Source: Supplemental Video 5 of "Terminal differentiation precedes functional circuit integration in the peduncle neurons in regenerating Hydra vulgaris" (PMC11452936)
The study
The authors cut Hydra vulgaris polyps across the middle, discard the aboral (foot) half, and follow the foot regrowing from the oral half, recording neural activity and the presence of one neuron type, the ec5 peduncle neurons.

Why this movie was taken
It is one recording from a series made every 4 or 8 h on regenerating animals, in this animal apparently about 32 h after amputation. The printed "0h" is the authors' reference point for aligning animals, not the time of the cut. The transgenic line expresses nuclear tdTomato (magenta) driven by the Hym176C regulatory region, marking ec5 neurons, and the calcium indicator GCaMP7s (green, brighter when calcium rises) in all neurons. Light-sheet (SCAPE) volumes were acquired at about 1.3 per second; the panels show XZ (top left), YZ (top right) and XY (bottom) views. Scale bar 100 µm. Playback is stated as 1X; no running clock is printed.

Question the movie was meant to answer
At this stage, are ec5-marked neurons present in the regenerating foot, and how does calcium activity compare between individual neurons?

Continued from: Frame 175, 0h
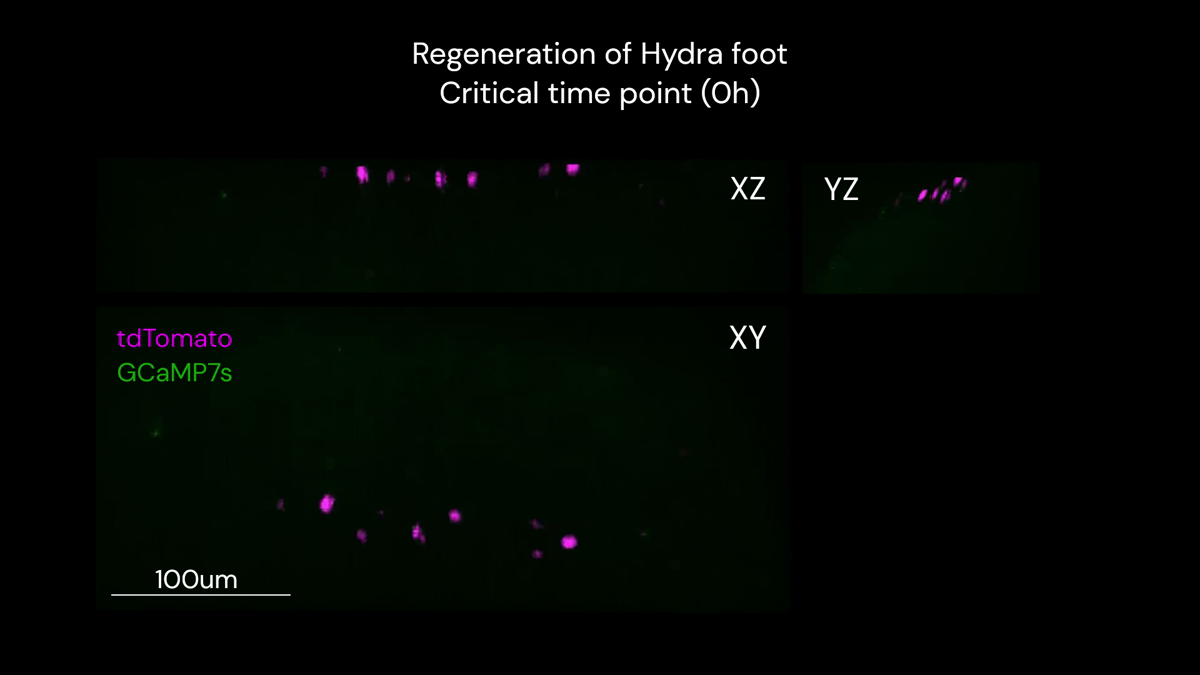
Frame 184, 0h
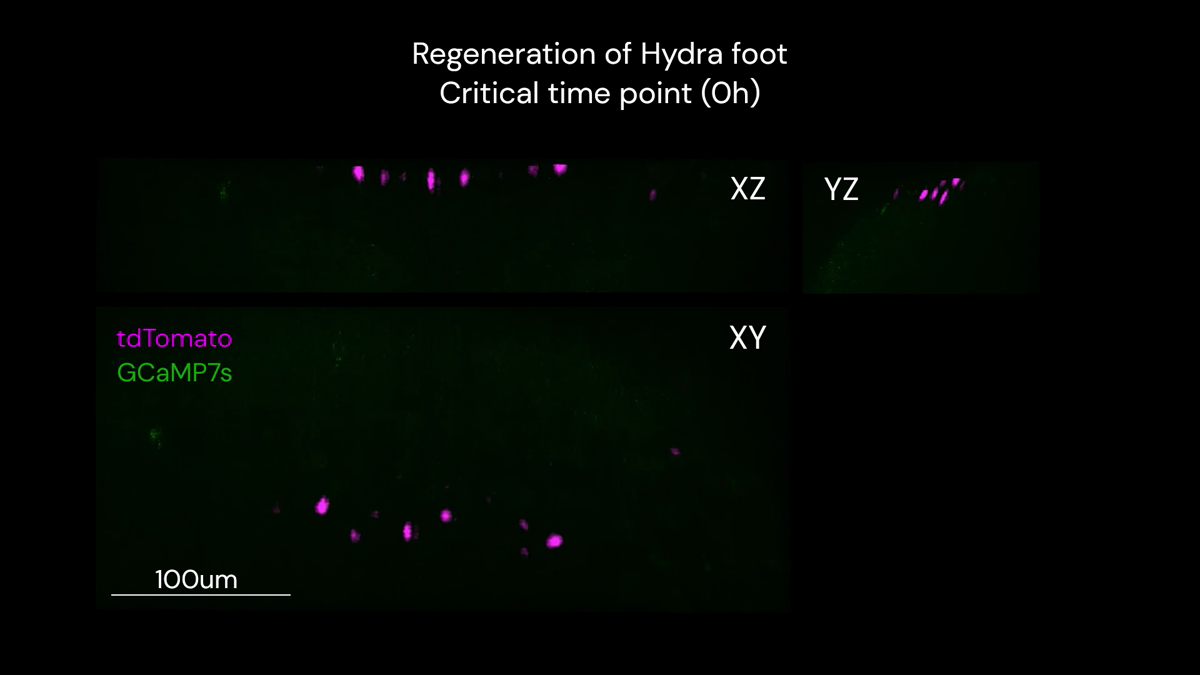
The ec5 neurons stayed silent while the tissue kept shortening, and no new volley can be claimed. Haze and fine flecks increased across the field in one step, but the video encoding redraws its dim background at that moment, so they do not report calcium. The one clear signal was the new unmarked spot about 100 µm beyond the farthest bright nucleus, which had already begun to brighten and became stronger. A single neuron active by itself is the simplest reading. A few dim patches beyond the strongest nucleus faded again almost at once and are too weak to interpret. No marked nucleus gained signal.

Smooth shortening continued: the strongest nucleus moved about 8 µm, the middle pair 5-6 and the farthest 3, so the row lost roughly another 3-4%. Its pace was steady, with no twitch like those that had accompanied calcium spikes, which also argues that the net did not fire together here.

A tdTomato nucleus over 80 µm from the strongest became clear, extending the ec5 population to a more distant, deeper part of the tissue. It was barely visible before, so motion probably exposed an existing cell.

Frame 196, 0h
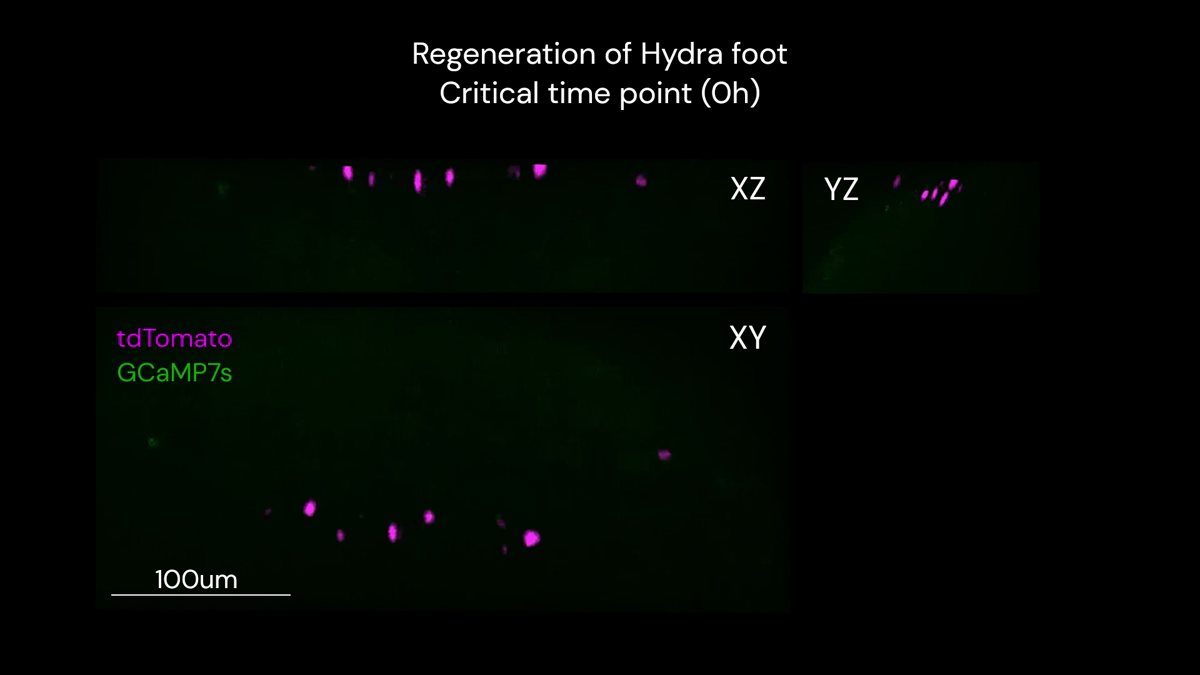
The ec5 neurons stayed silent while the tissue kept moving. The unmarked spot about 100 µm beyond the farthest bright nucleus dimmed and then recovered, so this single cell or neurite fluctuated alone. A faint patch about 23 µm from that nucleus reappeared only briefly, probably isolated activity too. No marked nucleus gained signal, including the strongest, whose tdTomato stayed bright. The fine flecks beside the row vanished early and were probably noise.

The strongest nucleus moved smoothly about 13 µm in some 3 s, the middle pair 8-10 µm and the farthest 7 µm, so the row lost another 4-5% without an abrupt contraction. However, the distant ec5 nucleus moved only about 6 µm, widening its gap from the strongest by a few micrometres. Shortening is therefore local rather than uniform, or combined with bending.

That distant nucleus dimmed, then a brighter, larger signal appeared at nearly the same place but several micrometres nearer the row's depth. Local bending probably lifted the cell, although a neighbouring nucleus could have replaced it in view.

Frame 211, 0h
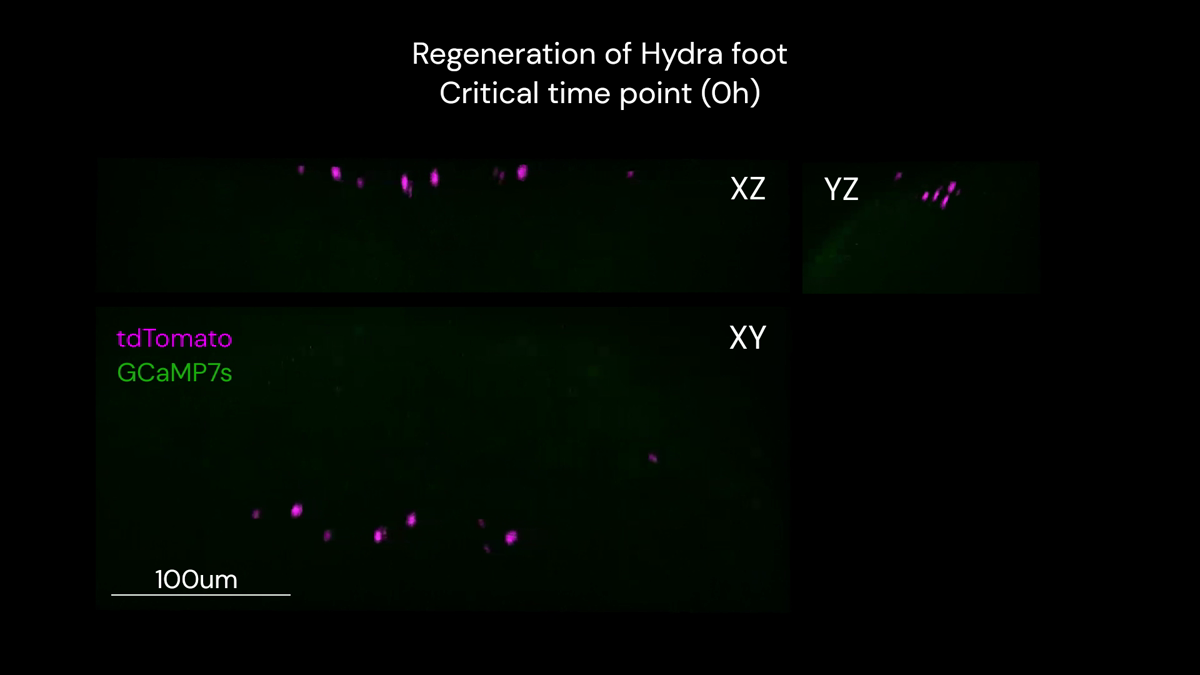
The nerve net settled into near silence while its epithelium kept deforming, so this slow movement needs no detectable volley in the sampled neurons. The last active unmarked spot, beyond the farthest bright nucleus, lost its GCaMP7s early and did not recover. No marked neuron gained signal, and the few late flecks are too small to distinguish from noise.

The strongest nucleus moved about 12 µm along the row, the middle pair 8-10 µm and the farthest bright one 7 µm, shortening the row by another 3-4%. The drift slowed late, as fading epithelial tone or bending might produce; a contraction burst would be abrupt. The distant ec5 nucleus moved only 6 µm and rose about 4 µm toward the volume edge while the row sank slightly, which supports local bending and probably explains its dimming.

A smaller tdTomato body gradually separated beside one middle nucleus, slightly deeper. This favours two adjacent ec5 nuclei, although a lobed or fragmenting nucleus remains possible; new reporter synthesis would be too slow.

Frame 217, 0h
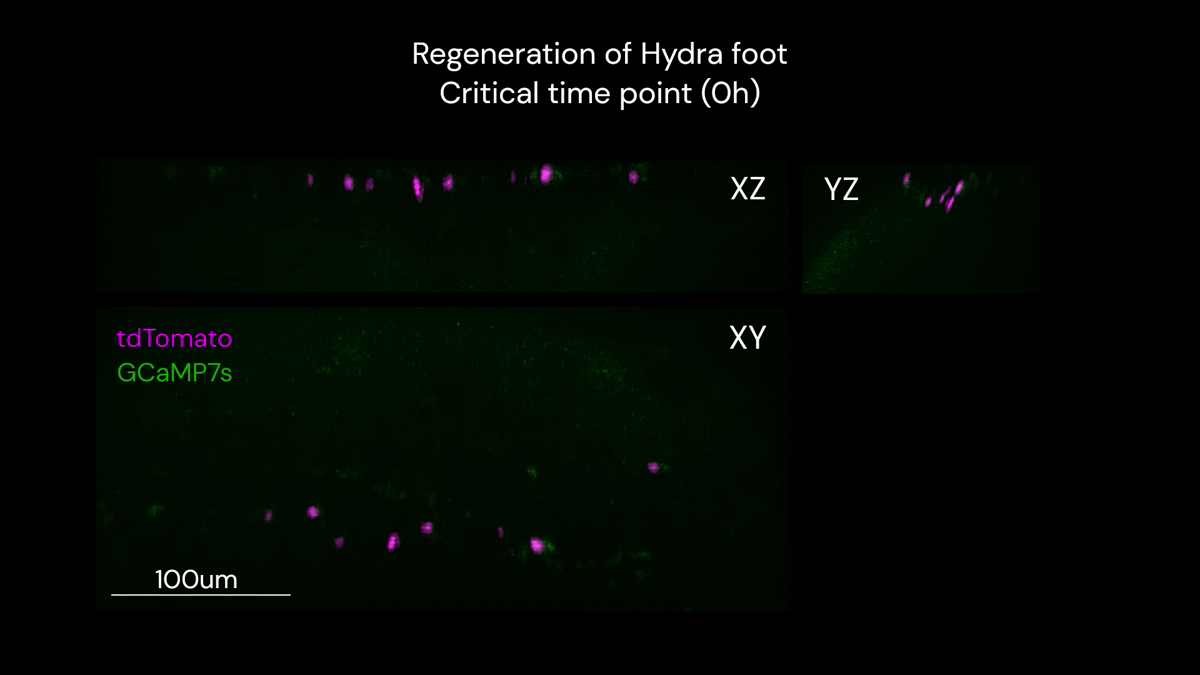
The nerve net fired a new volley after some 18 s of near silence, and at least two ec5 neurons probably took part. GCaMP7s rose within one volume beside the strongest nucleus and the distant one, along with unmarked cells or neurites on both sides of the row, including the spot beyond its far end. Nuclear depth had barely changed by then, so sampling alone is an unlikely cause, although later sinking may have exposed more cytoplasm. The middle pair again showed no clear response, and the farthest bright nucleus and its neighbour at most a faint one. In intact polyps ec5 neurons that fire together can still differ in response size (PMC8144215), so this unevenness fits weak responses as well as incomplete coupling or uneven indicator expression.

The tissue reversed in the same volume. Nuclei that had been drifting about 1 µm per volume one way jumped 4-9 µm the other way, and by the end the strongest had moved about 15 µm and the others in the row 9-10 µm. The row lengthened by about 5% while the gap from the strongest to the distant nucleus shrank by about 12 µm. So sharp a switch with calcium makes a muscle contraction triggered by the volley likely. The row lengthening is not against this, since its direction relative to the contracting fibres is unknown.

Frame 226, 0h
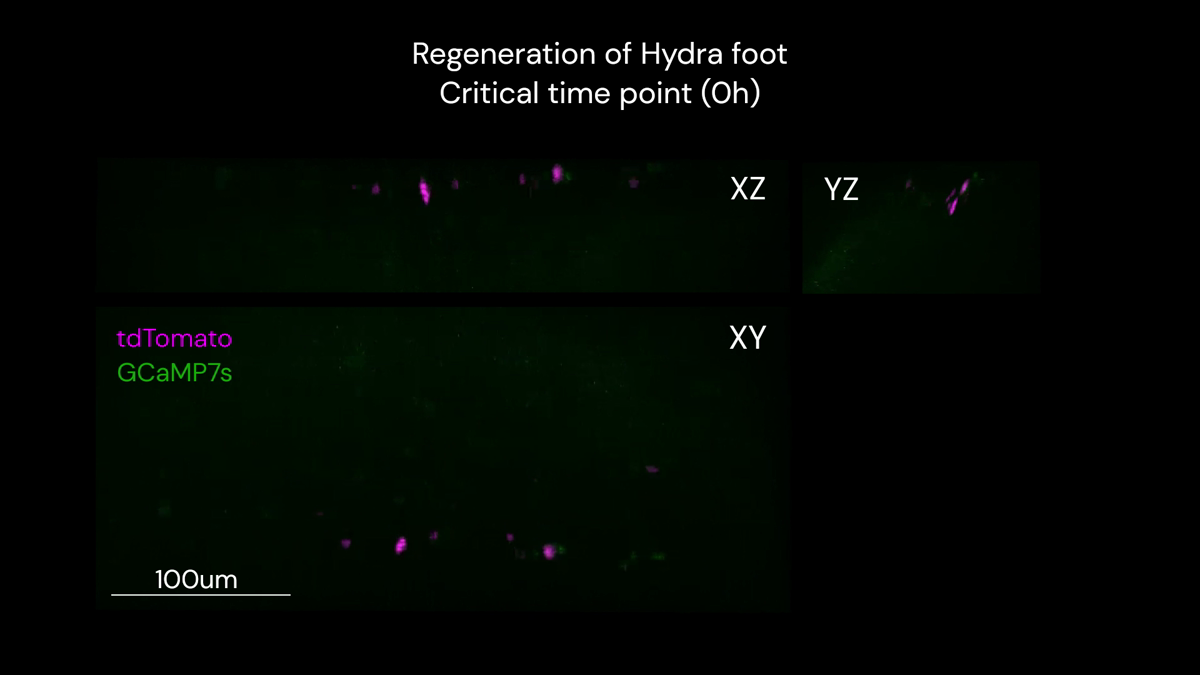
The latest volley waned unevenly, with calcium lingering on the side of the strongest ec5 neuron. GCaMP7s beside that cell shrank to a small spot, while two unmarked patches beyond it stayed visible. The spot beyond the far end faded, as did signal beside the distant ec5 nucleus. That nucleus's tdTomato dimmed too, so lost sampling may explain part of its fall. The brighter middle nucleus stayed strongly marked without clear GCaMP7s, keeping it apart from this response.

The two farthest nuclei sank and faded until one was gone and the other a trace. tdTomato is too stable for the cells to have switched off this quickly, so tissue motion probably reduced their sampling.

The strongest nucleus moved about 7 µm and the next nucleus along the far side 4 µm, lengthening the row by 2-3%. Movement slowed sharply after the jump that came with the volley, then continued at 2-3 µm per volume as calcium fell. A contraction outlasting its trigger, recoil or bending could each carry the tissue on; this tail does not weaken the link between the volley and the initial jump.

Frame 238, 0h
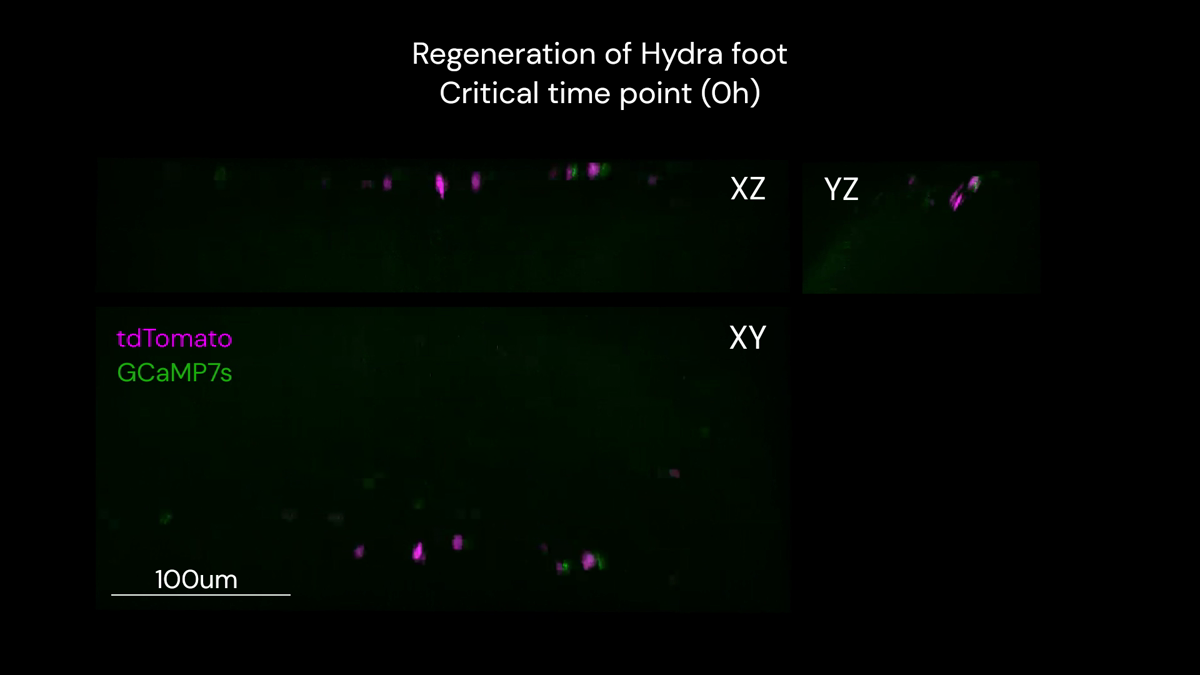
A new volley swept the net, and the strongest ec5 neuron joined while most marked neighbours did not. Its GCaMP7s first faded to near rest with the patches beyond it, then returned late on both sides of the nucleus, strongest against a faint tdTomato body about 15 µm away, probably another ec5 neuron. The familiar far spot, some 235 µm off, and several unmarked cells or neurites beside the row rose with it, so common drive is likelier than sampling alone. The middle pair and farthest bright nucleus gave no clear response, even though one middle nucleus became much better sampled. The patches beyond the strongest cell vanished, perhaps carried out of the volume.

The strongest nucleus moved about 22 µm, mostly late as calcium rose, against 8-13 µm for the others, lengthening the row by roughly 13%. Since an earlier volley also accompanied faster lengthening, purely passive recoil now looks less likely; contraction of nearby or circular muscle could stretch this region, though sliding or bending remains possible.

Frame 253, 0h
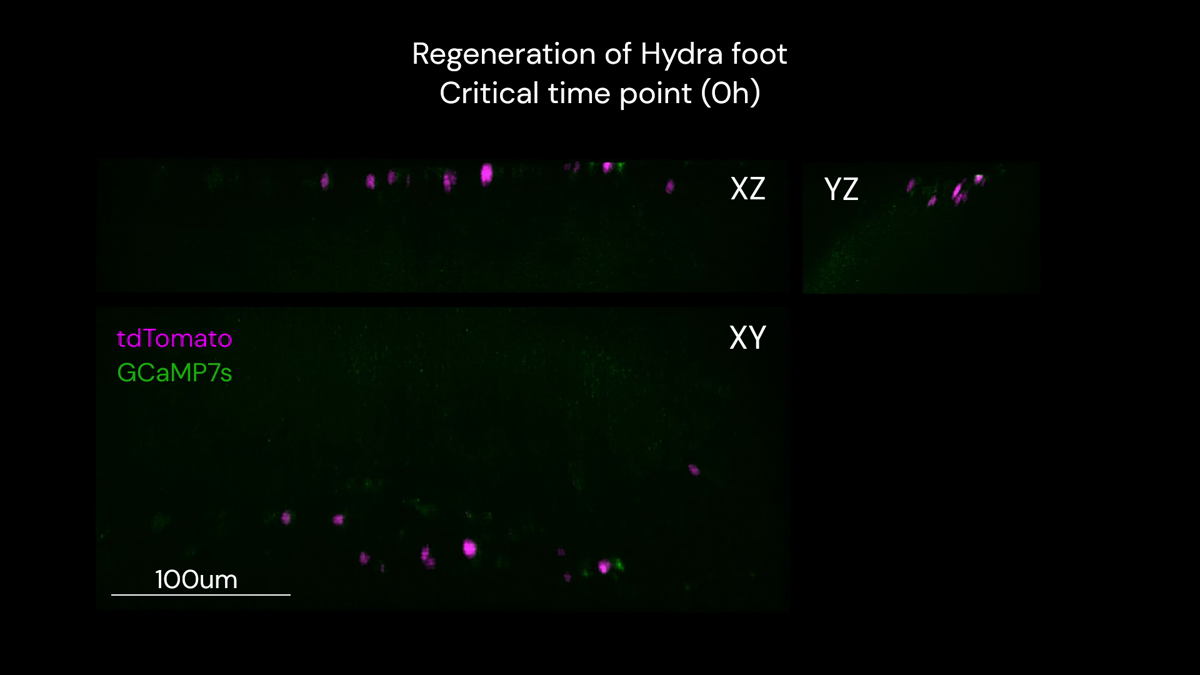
The last volley decayed, and a further one began at the very end. Signal beside the strongest nucleus fell to about a third of its peak, then rebounded about fourfold in the final volume. Patches reappeared beside the row in that volume too. The video's dim background was redrawn then, so the fine flecks are noise and the weak patches cannot be timed, but the rise beside the strongest cell is far larger than other refreshes gave. The nuclei, which had almost stopped, jumped 3-4 µm together at the same moment, as in earlier volleys.

Two clear tdTomato nuclei emerged about 23 and 46 µm beyond the last visible nucleus at the far end. Their spacing from each other and from the middle pair matches the two far-end ec5 nuclei lost a few seconds before, so the same cells probably returned as the tissue moved; about ten nuclei are now visible. The pale patches that preceded them carried both signals about equally and are better read as these nuclei dimly sampled than as calcium in unmarked cells.

The middle pair stayed without clear GCaMP7s. One middle nucleus dimmed into separate lobes, favouring adjacent nuclei. The row lengthened about 4-5%, in steps that coincide with calcium and pause as it falls, which supports volley-linked muscle activity.

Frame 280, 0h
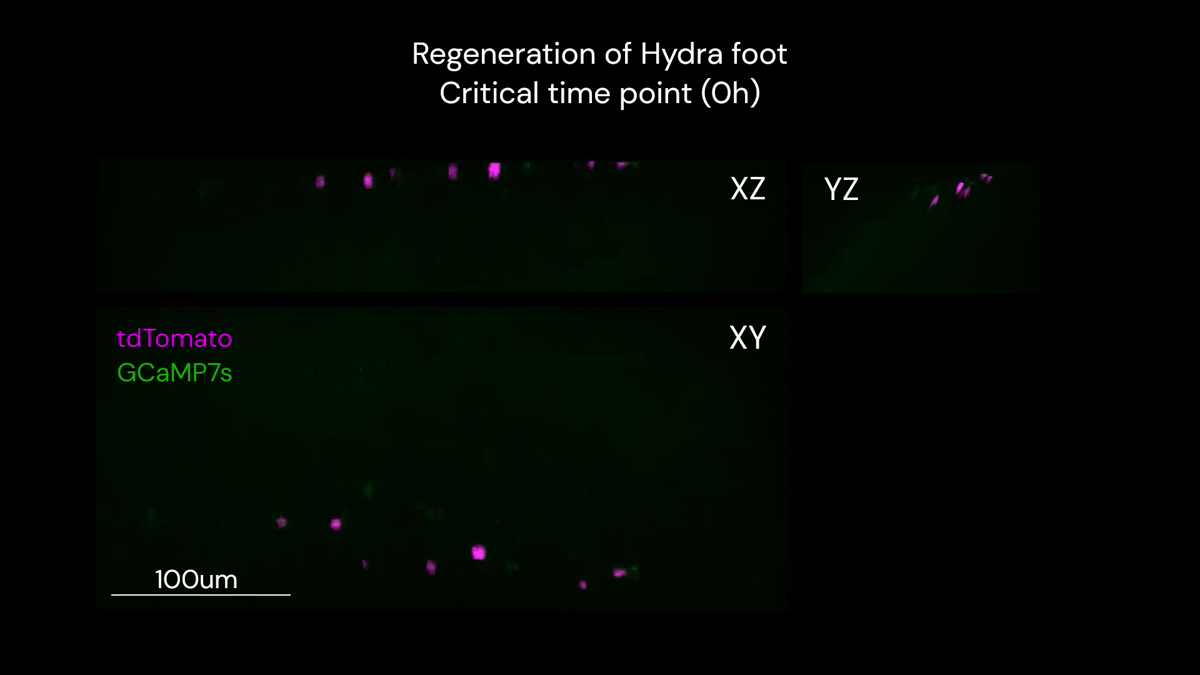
The volley that had just begun ran its course, and small twitches continued while calcium fell. GCaMP7s beside the strongest ec5 neuron dropped by more than half within about 2-3 s, paused, then declined slowly. That nucleus's tdTomato also shrank at the volume edge, so lost sampling probably contributed. Patches in unmarked cells or neurites beside the row faded more slowly, and the spot beyond the far end kept a faint signal. The brighter middle nucleus and the two returned far-end nuclei stayed well marked without clear calcium rises.

Twice, about 3 s apart, all nuclei jumped roughly 2-3 µm in one volume and then stopped. No comparable calcium rise is visible with these jumps. In intact polyps some contractions likewise lack a detected ec5 spike, mostly after a series of spike-linked ones (PMC8144215); here neurons outside the volume could also have fired.

The strongest nucleus moved about 9 µm and the brighter middle one about 6 µm, largely in these jumps, while the far end shifted 1-3 µm the other way, so the row lengthened about 6%.

The distant ec5 nucleus vanished early. Reporter loss could not be so fast; sampling or optical access probably changed.

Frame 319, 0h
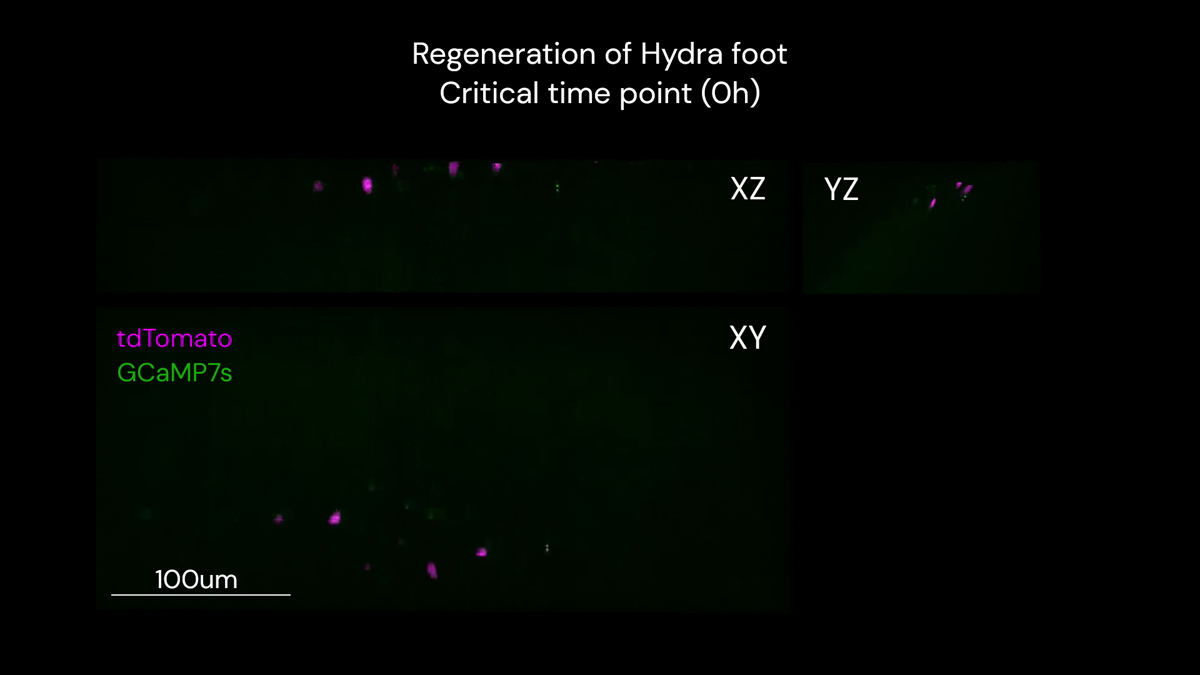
The nerve net sank toward rest while the tissue kept twitching weakly and carried the strongest ec5 neuron out of the imaged volume. Its GCaMP7s faded first, then its tdTomato shrank steadily against the upper depth edge and vanished. The neuron was therefore probably lost from view rather than dead, and its calcium can no longer be judged. The brighter middle nucleus thinned against the same edge, while the two far-end nuclei sank about 2-3 µm. These opposite depth changes favour tilting or bending for the further 3-4% lengthening seen before the strongest nucleus vanished.

Three more small jumps, of about 1-2 µm each and 3-4 s apart, moved the nuclei together. They keep the rhythm of the earlier ones but grow weaker. A faint patch about 17-20 µm from the brighter middle nucleus and others beside the row were visible around the first jump, though a background refresh hides their onset, and they then faded. This resembles the fading end of a series of contraction pulses.

The distant ec5 nucleus briefly reappeared at low intensity, then faded again, supporting lost sampling rather than reporter loss. No marked nucleus showed a clear calcium rise. Sharp paired dots that appeared at the end match no nucleus or cell body and are probably noise.

